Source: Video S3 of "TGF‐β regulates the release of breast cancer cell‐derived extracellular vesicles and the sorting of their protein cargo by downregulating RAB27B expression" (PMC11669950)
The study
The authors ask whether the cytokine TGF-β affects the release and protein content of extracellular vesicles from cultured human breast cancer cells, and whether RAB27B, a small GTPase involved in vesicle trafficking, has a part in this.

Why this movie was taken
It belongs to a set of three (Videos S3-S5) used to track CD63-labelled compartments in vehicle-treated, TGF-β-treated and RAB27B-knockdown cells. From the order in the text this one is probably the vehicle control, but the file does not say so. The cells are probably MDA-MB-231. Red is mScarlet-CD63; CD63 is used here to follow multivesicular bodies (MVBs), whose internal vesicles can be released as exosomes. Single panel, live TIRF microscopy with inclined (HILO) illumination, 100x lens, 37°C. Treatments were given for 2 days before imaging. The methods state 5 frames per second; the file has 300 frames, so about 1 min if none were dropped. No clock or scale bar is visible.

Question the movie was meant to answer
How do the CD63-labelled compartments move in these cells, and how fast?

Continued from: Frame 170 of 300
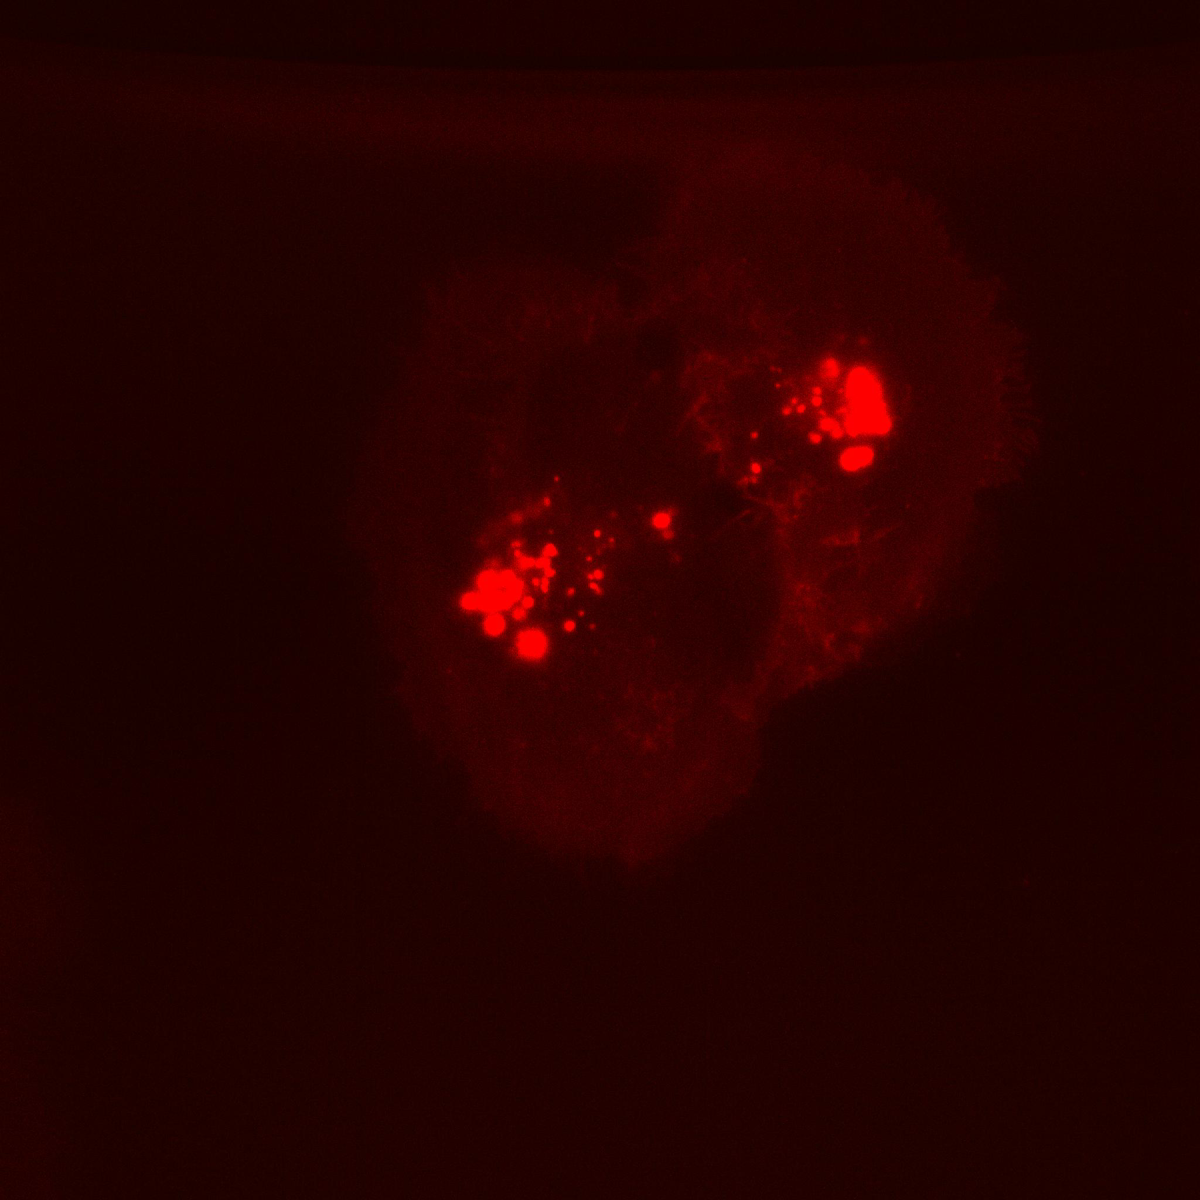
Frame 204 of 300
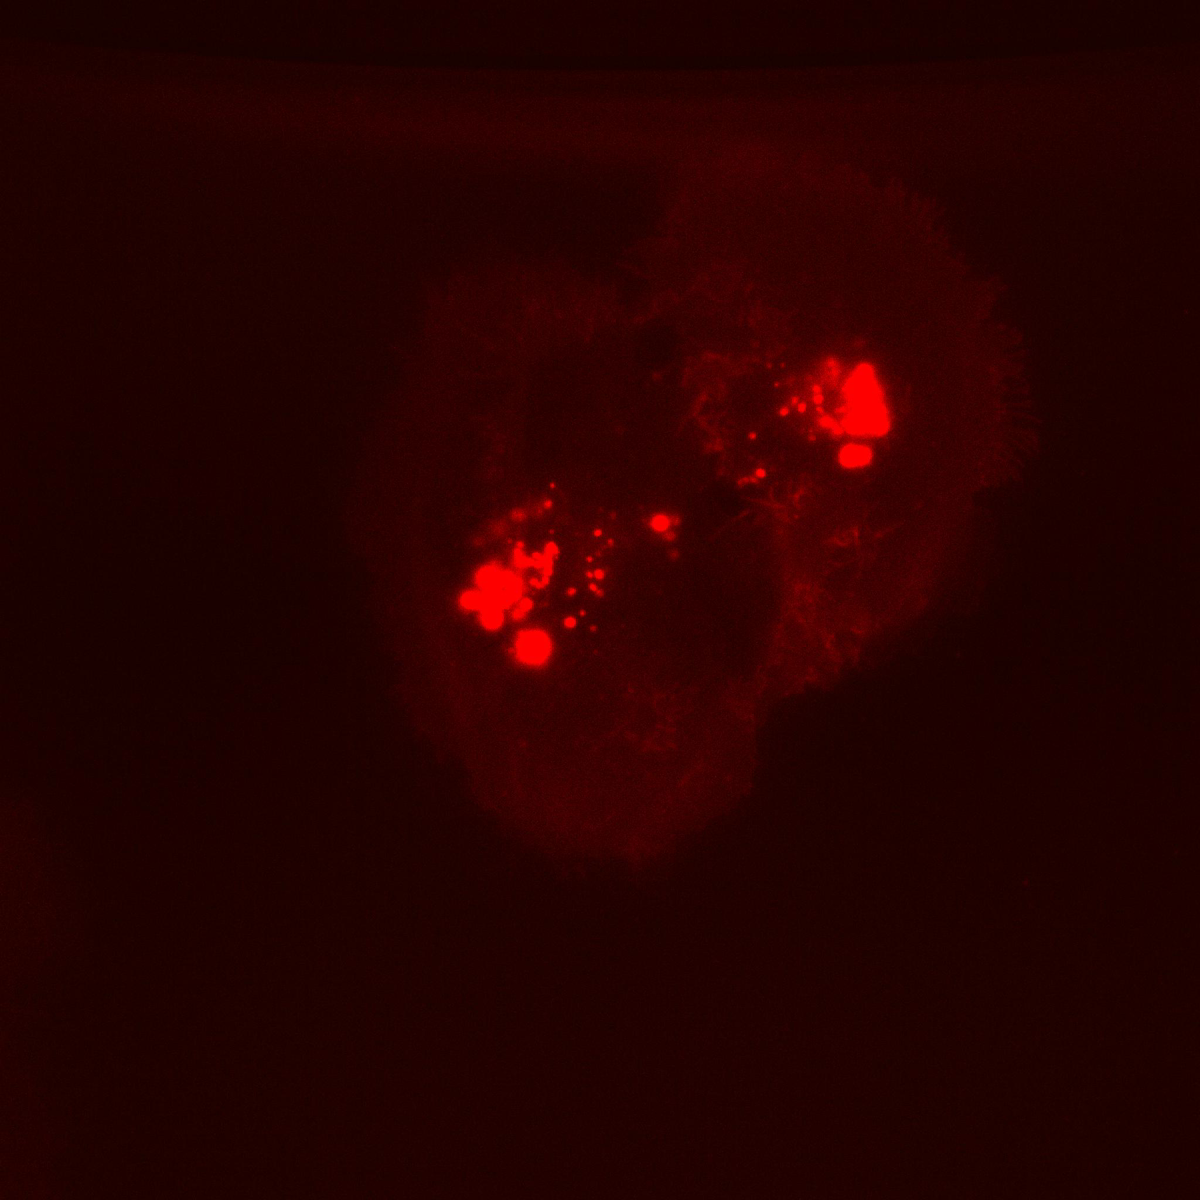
The late endosomes pack more closely in the lower cell over these 7 s, while faint carriers make the longer trips. Midway to late, a dim CD63 compartment runs about seven diameters in a straight line in 1.4 s and stops at the bright isolated compartment. That looks like motor delivery to a contact site, although passing above or below it is possible. In the upper cell, another starts moving inward in the last second.

The patch left where the small, lone compartment stopped fades out within about 3.5 s, without moving or sharpening again. That fits dispersal in the plasma membrane, but also loss from the illuminated layer. In HeLa cells, CD63-pHluorin signals from MVB fusion last far longer, about 107 s on average [PMC5839777], so typical exosome release is not established.

The smaller large round compartment, already touching the cluster, presses further in within the first second or two and stays there. It keeps a distinct rounded lobe, which suggests docking or overlap in depth rather than full fusion. Small compartments above the cluster close up into a curved, nearly continuous chain, probably through short motor-driven moves and tethering. Most others hold their places. The upper cell's two-lobed group reorients beside the cluster but keeps its gap, and near the cell contact the brighter of a close pair shifts by under a diameter.

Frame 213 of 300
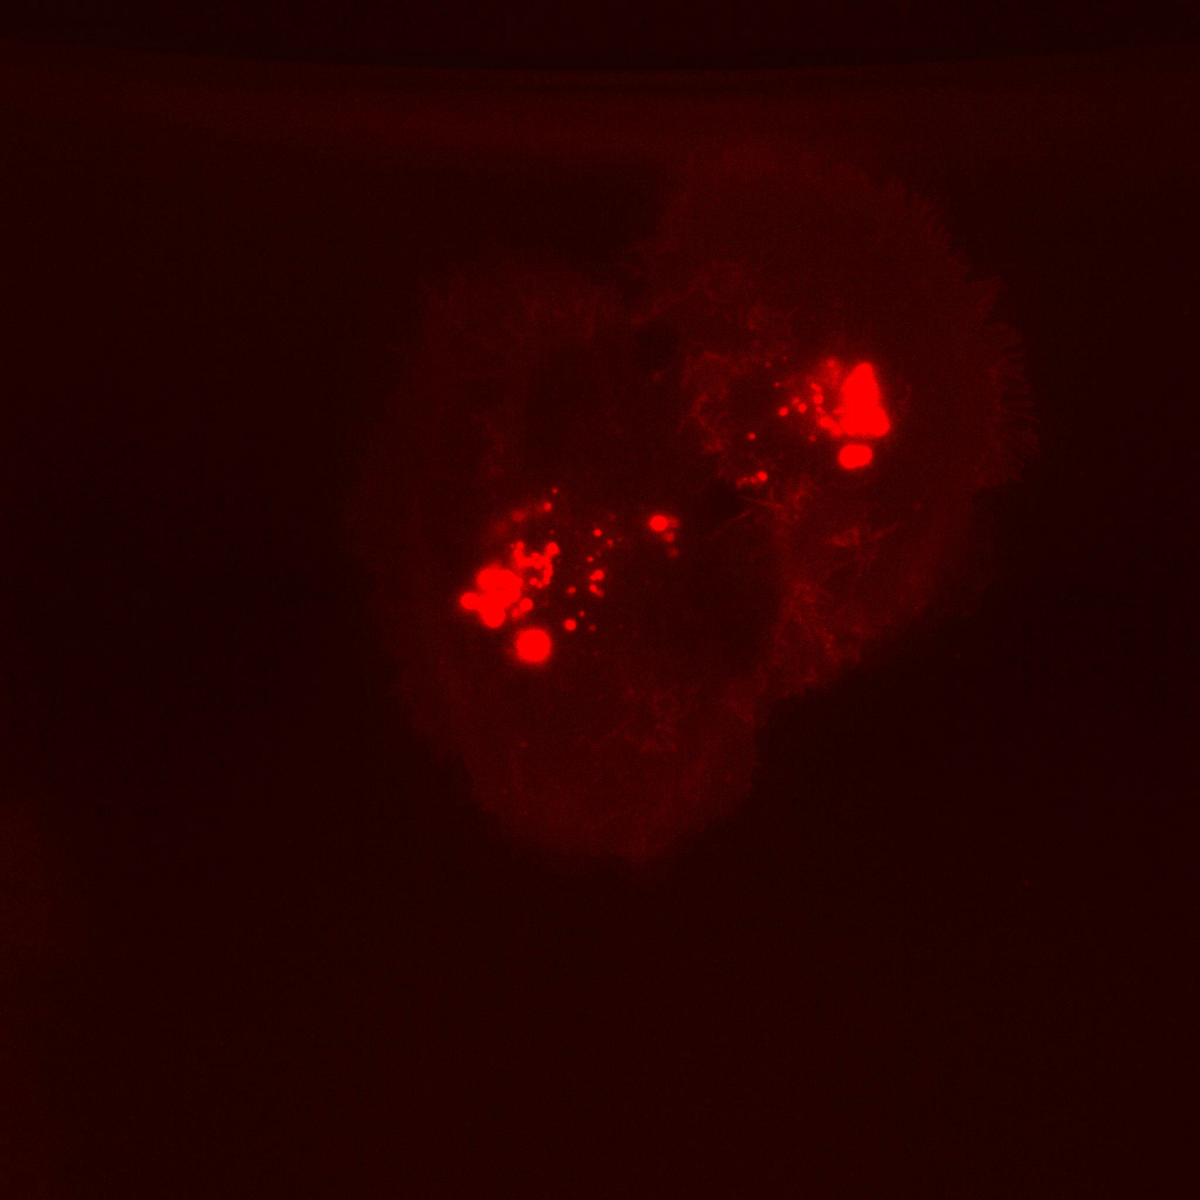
A small, faint CD63 carrier crosses the outer cytoplasm of the upper cell over these 2 s or so, covering about six diameters toward the compartments scattered beside the cluster. It moves at every step without turning back, so transport along a microtubule is likely, and the inward direction would fit dynein if microtubules radiate from the cluster region.

The bright late endosomes move only by fractions of a diameter. In the lower cell, the cluster's upper edge seems to draw in, the largest compartment looks slightly smaller and a faint seam shows in the cluster's middle. The whole lower cell, including its diffuse CD63, is briefly dimmer at the end, so most of this need not be movement. The seam suggests that at least part of the mass is packed organelles, and the curved chain above the cluster still holds together.

Farther out, a small compartment closes the gap to a larger neighbour until they touch, probably by a short motor-driven step or constrained jostling. The isolated pair stays in contact and the upper cell's two-lobed group keeps its gap. No release is evident.

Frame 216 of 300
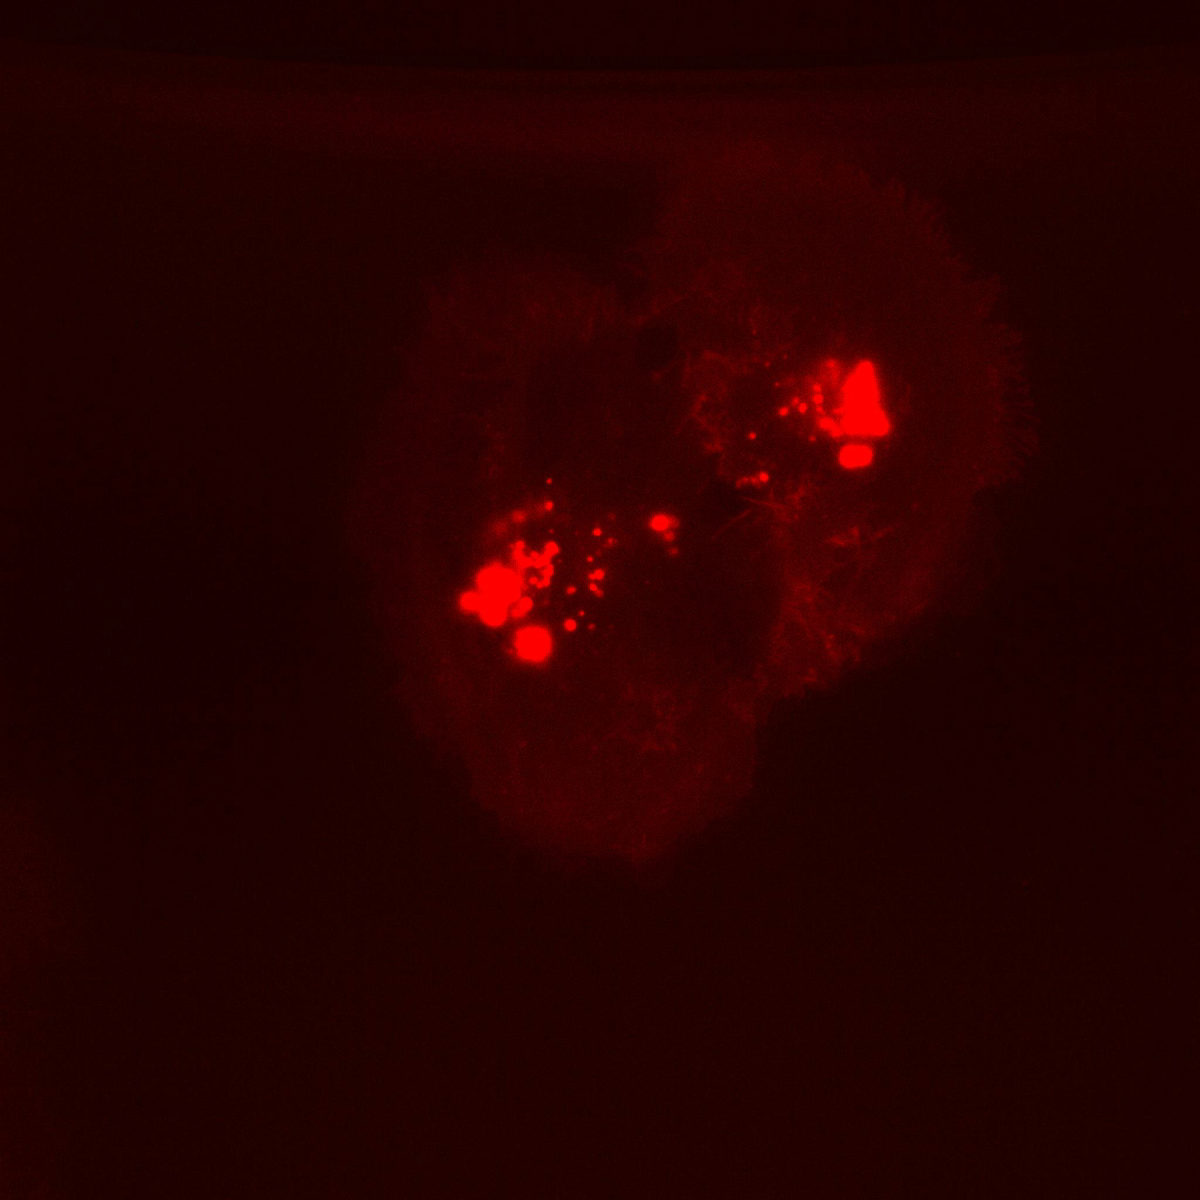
The late endosomes mostly hold their arrangement over this roughly 0.6 s. The lower cell's main cluster looks larger, the seam inside it fills and the largest round compartment looks slightly broader, but the diffuse CD63 of the same cell brightens with them while the upper cell barely changes. A brief change in illumination of this cell therefore explains these outlines better than movement, fusion or a focus change, and near saturation a small brightening is enough to hide a seam.

The clearest travel is by a small CD63 compartment above the scattered group, which shifts about one of its diameters away from the cluster, mostly in the last 0.4 s. That direction would fit a brief kinesin-driven step if microtubules radiate from the cluster region, but one short move cannot identify the motor. In the upper cell, the faint carrier that was running inward slows to less than a diameter. Pausing after a run would fit a motor letting go or the carrier meeting a tether or obstacle. The curved chain stays in place, the upper cell's cluster and its neighbour keep their gap, and no release is evident.

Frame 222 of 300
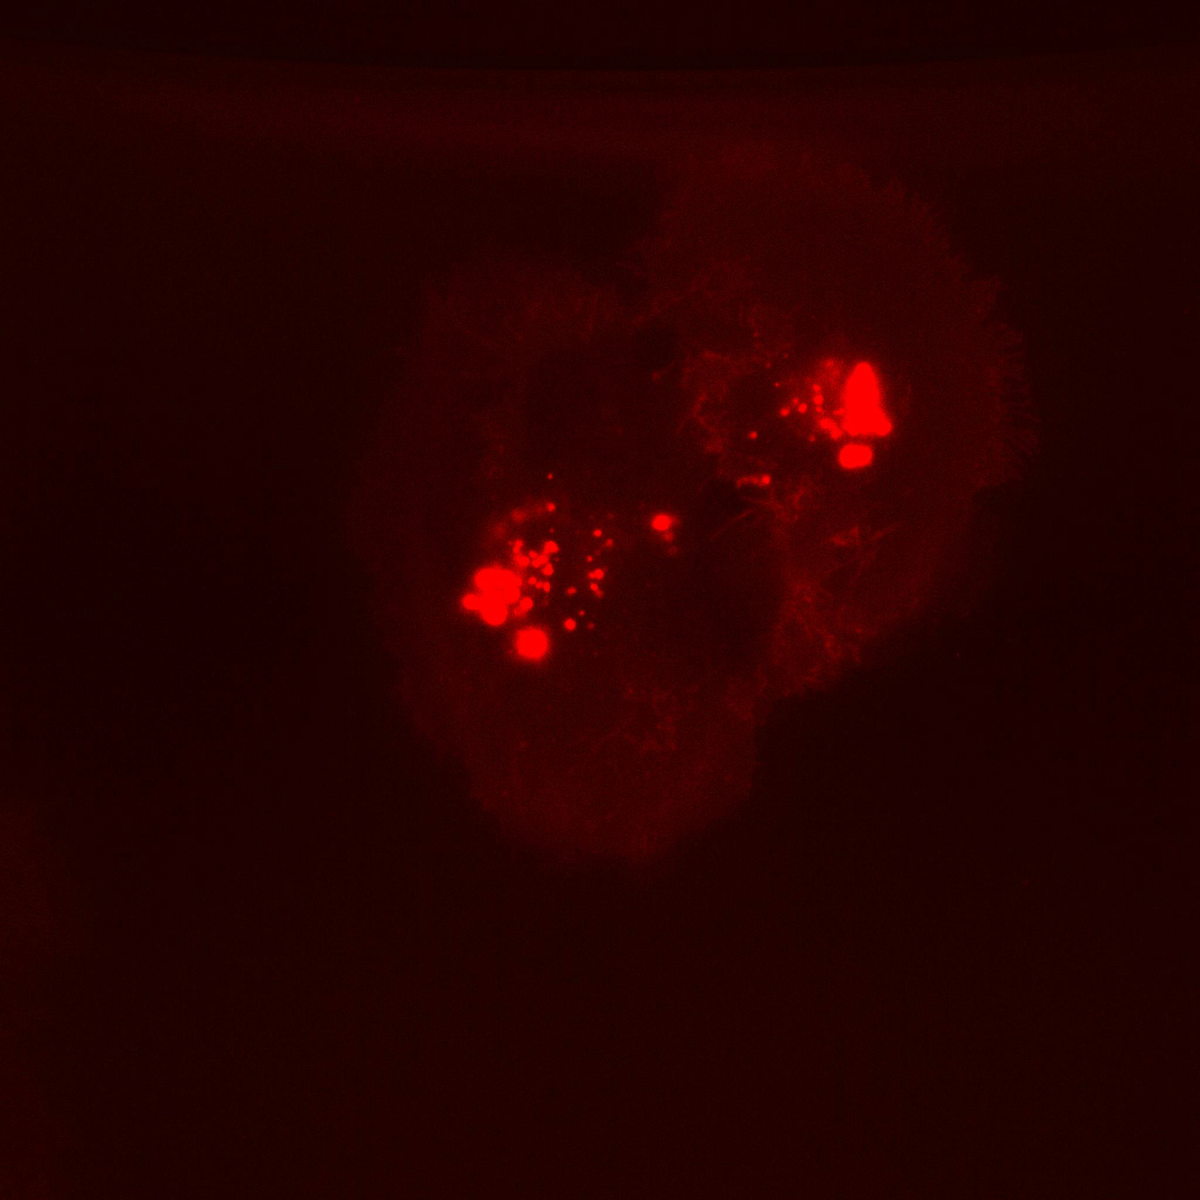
The late endosomes make almost no net travel over this 1.2 s or so, apart from small steps. The small CD63 compartment above the scattered group moves about one more diameter away from the cluster within the first second, then stops, so its short outward trip was a run with an end rather than random jostling. Intermittent motor engagement would explain it.

In the lower cell, the lower beads of the chain above the cluster come apart and stay apart for the rest of the interval. Organelles held together by tethers can part like this, whereas a fused tubule would have to divide. The cluster's upper edge seems to draw in, its seam returns and the largest compartment narrows. These changes go with a renewed dimming of the whole lower cell, so they say little about movement, and the filled seam in the last interval says little about fusion.

The scattered compartments and the isolated pair nearly hold their places, so tethering or crowding probably still dominates; in other cells, tethers to the endoplasmic reticulum restrict endolysosome movement [PMC8316374]. The upper cell's two-lobed group keeps its gap from the cluster, and no release is evident.

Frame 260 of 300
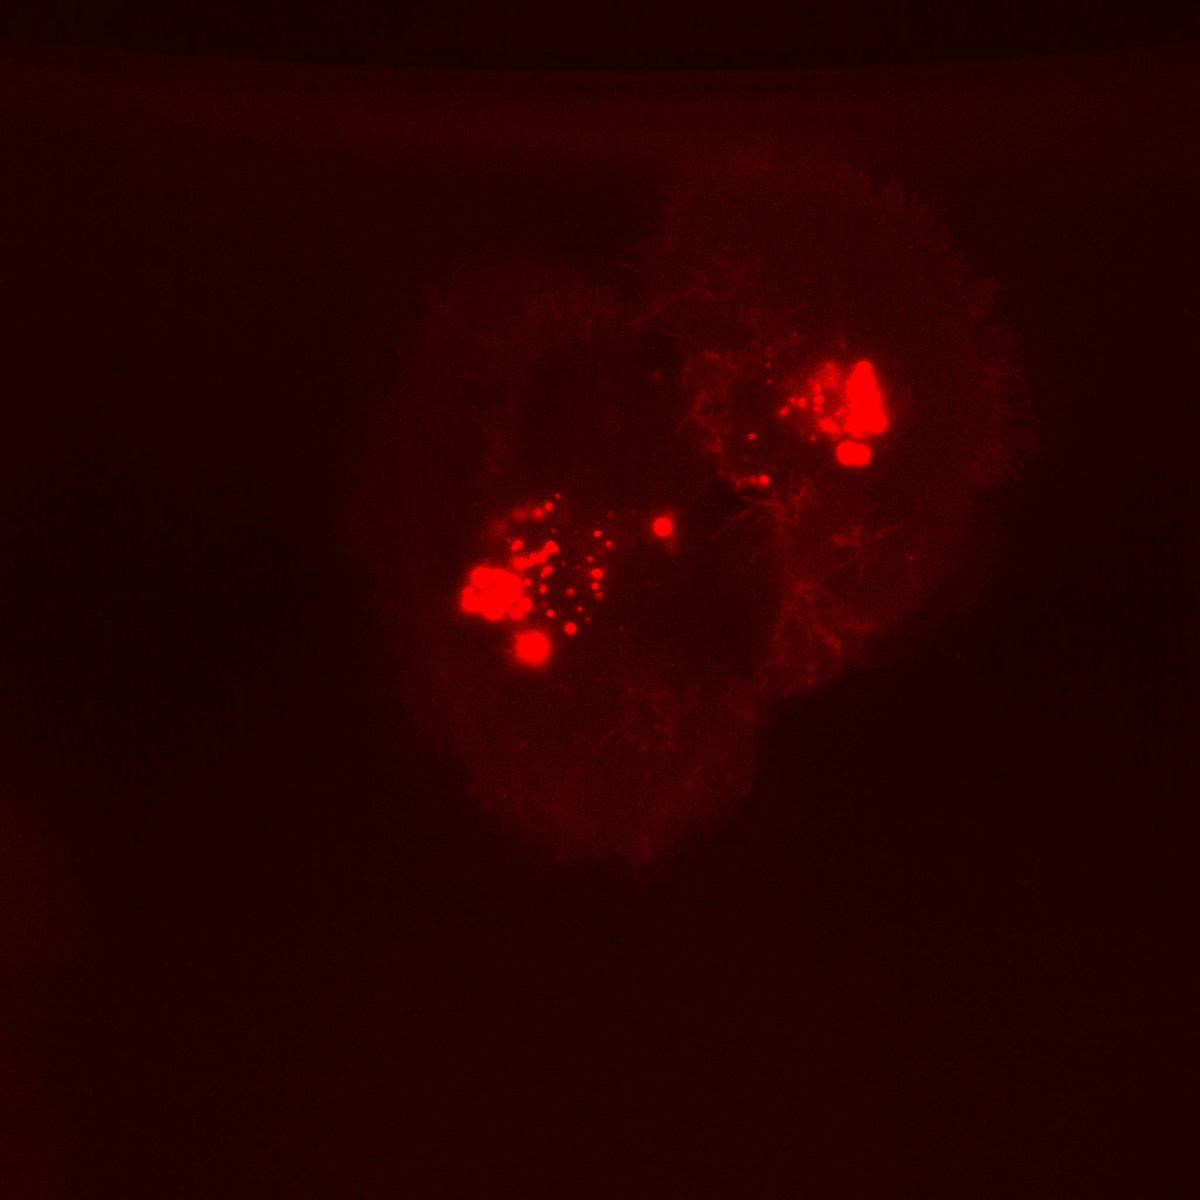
A faint CD63 carrier makes a long outward run in the upper cell over the last 5 to 6 s, while the lower cell's crowded organelles loosen and pack again. The carrier leaves the region beside the cluster and covers about ten diameters toward the cell margin, pausing briefly on the way. That fits microtubule transport by an outward motor such as kinesin, if microtubules radiate from the cluster.

In the lower cell, a curved cleft opens through the cluster by mid-interval and narrows again by the end, so separate organelles are packed side by side. Beads above it line up into a nearly continuous band; close tethering, perhaps along a shared microtubule, fits better than fusion, since this chain has separated into beads before. The compartment on the cluster's inner flank now touches it, while the largest one edges away by about a tenth of its diameter.

Just above the scattered group, a small compartment separates from a close trio toward the cluster, and another becomes distinct nearby. The isolated compartment's touching neighbours are no longer resolved and it looks rounder, with a faint body still below it; fusion is possible, but so is overlap in depth or departure. The upper cell's two-lobed group tilts midway and then turns back, so it pivots rather than travels. No release is evident.

